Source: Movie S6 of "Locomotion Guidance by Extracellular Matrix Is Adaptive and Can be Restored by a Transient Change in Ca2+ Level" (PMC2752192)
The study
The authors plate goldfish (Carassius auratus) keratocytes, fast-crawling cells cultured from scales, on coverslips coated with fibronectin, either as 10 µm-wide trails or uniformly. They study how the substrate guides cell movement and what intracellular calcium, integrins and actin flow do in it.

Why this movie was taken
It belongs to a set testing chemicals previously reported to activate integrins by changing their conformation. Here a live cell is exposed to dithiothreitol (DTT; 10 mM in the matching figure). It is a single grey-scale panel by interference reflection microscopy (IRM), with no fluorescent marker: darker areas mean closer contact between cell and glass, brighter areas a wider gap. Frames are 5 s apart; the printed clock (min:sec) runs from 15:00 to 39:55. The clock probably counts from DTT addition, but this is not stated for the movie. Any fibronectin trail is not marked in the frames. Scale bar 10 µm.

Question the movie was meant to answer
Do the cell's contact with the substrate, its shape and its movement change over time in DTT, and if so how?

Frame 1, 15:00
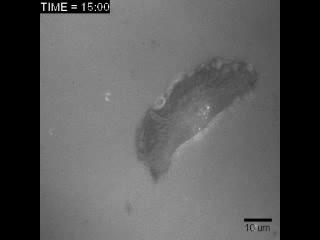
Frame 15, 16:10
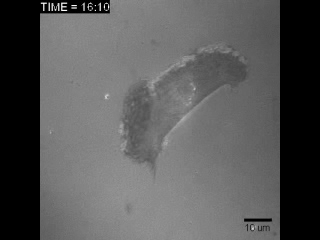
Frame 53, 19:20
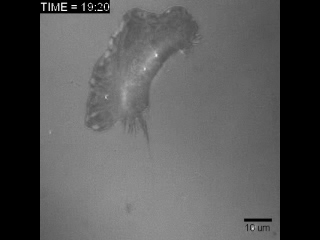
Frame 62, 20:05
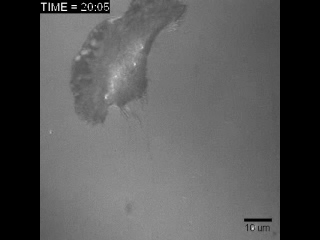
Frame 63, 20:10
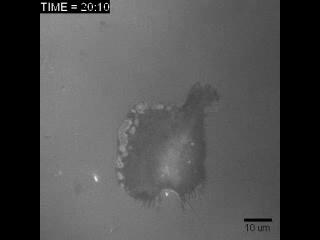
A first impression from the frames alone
The front paused on what looks like the far border of the strip before the rear caught on its near border. Frames: between 15:00 and 15:40 the lower leading flank advanced several micrometres. From about 15:40 to 17:50 it then crept only about 2 µm, with a nearly straight margin and a lifted fringe just ahead of close contact, while the rest of the cell kept moving. After about 18:15 it broke forward as a mottled, poorly attached lobe. By eye, the pause position lies about 10 µm ahead of the line where the rear halted at 19:25-19:40, and parallel to it. That is about the width of the rear contact band seen later. Inference: the cell may have been crossing a strip, with the front hesitating and lifting at the exit border and the rear then held at the entry border. The notes treat the front's slow phase and the rear halt as unrelated; one geometry could explain both. It would also mean the substrate limited this cell before the stall, which weakens a purely time-dependent DTT explanation.

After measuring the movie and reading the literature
Fibronectin strip borders hold a drugged cell
In one fish skin cell exposed to DTT, the front paused for one to three minutes at the far border of a roughly 10-micrometre fibronectin strip and the rear later caught on the near border, so where the cell was, and not only how long it had been in the drug, shaped its movement.

What cannot be tested comes first: the movie has no fibronectin label, and no drug-free cell is filmed crossing a far border finely enough. The claim is therefore about one DTT cell and about position, not about the molecular cause.

The cell crawls leftwards and meets something fixed in the glass. After aligning three stage positions on debris marks, the lower front runs forward, slows along a nearly vertical line for one to three minutes depending on the row, then breaks out. Its speed falls from 11 to 0.6 um/min and returns to 10, while the upper front continues at 12-15 um/min. The first reader's pause is real but graded, and the lower rows leave nearly together, which points to a cell-wide release.

The line is one strip width from where the rear later halts. The two are parallel (-2.6 and -2.2 degrees) and about 9 um apart, and the late dark contact band fills the same interval.

The strongest evidence was not in the reader's note. The interval shows itself as the front enters: lamella to the right is lifted and bright, turns dark on crossing the near border, and brightens again for about 4-6 um past the far border before darkening as it moves on. Upper rows reach the same lines up to 200 s later and respond at the same positions. A response fixed in space but staggered in time is hard to explain by drug time alone.

The MnCl2 cell (Movie S5) repeats this only in part. Its front stopped at two lines about 9 um apart, matching the second drawn trail, and its rear dwelt at the first trail's outer line. But its front did not stop at the first trail's far border, its first long stop was on entering a strip, and its top rows passed the second far border with little delay. So 'the front hesitates at strip exits' holds in 1 of 1 DTT cell and at 1 of 2 strips in the MnCl2 cell.

The source paper identifies the interval: Fig 2D draws the trail over the dark band, and its 17:00 panel catches the front at the far line. The text reports lasting adhesion to the path and progressive inhibition but, in the passages read, not the pause, the recovery or the two-border sequence.

What changes is limited. This movie alone cannot show a purely time-dependent slowing, because position also shaped the movement before the stall. It does not show whether DTT matters for the pause. A mock-treated cell's stills show no strip-limited dark zone, and an untreated front crossed a near border steadily, but neither tests the far border. Control of keratocytes by adhesive stripes is known, so this is a new case of a known kind.

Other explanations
1. Time-dependent DTT slowing as the sole cause (0.03). For: the paper reports progressive slowing. Against: the upper flank ran at 12-15 um/min meanwhile, the lower flank recovered to 10 um/min, and later rows paused at the same place.
2. The line was made by the cell: the pause left adhesions that the rear and late band reused (0.03). For: the late band coincides with the dark zone, and bare glass shows no strip. Against: contact darkened on first arrival at x about 207 with rows up to 200 s apart, and Fig 2D draws the trail there.
3. Ordinary turning or pivoting with a flat margin (0.01). For: lower rows released together, a cell-wide event. Against: parallel to the rear line and one strip width away.
4. Stage, focus or illumination artefact (under 0.01). Against: marks fixed, and the line follows the glass.
5. Borders do this without DTT (about 0.5; compatible with the main explanation). Fig 2A's mock-photolysis cell crosses a trail with no strip-limited dark zone in four stills, but a 1-3 min pause could fall between stills.

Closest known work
PMC2752192 (source, opened): same cell, trail drawn, stable adhesion to the trail stated. Left as new: the timed front pause at the far border, the recovery of speed, and the rear stopping at the near border.
PMC3669322 (opened, passages; nearest outside paper): phase-field model in which cells bounce off a low-adhesion step, can be trapped at stiffness steps, and centre on or move along adhesive stripes; it cites Csucs et al 2007 on keratocytes on printed fibronectin stripes (not opened; known only through this citation). Same: adhesive borders control keratocyte-like fronts. Differs: a model, no integrin-activating drug, no front-then-rear sequence in the passages read.
PMC3086868 (abstract only): adhesion strength changes keratocyte shape. PMC7511357 (abstract only): protrusions bridging matrix gaps in other cells.

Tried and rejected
Direct strip contrast on bare glass: none found. S4 as a drug-free control: its front reached the near border at a steady rate, with no visible pause there, but calcium was uncaged before it reached the far border. S1: too coarse. S3: opened as a drug-free cell but not analysed, so spontaneous front pauses without a border were not measured. A jump in cell shape between frames 62 and 63 suggests possible unrecorded time at the stage move; unresolved and not used. Band fits at the frayed lower end (7 and -29 deg) were not used. The claim that every strip exit stops a drugged front was dropped because S5 shows it at 1 of 2 strips.

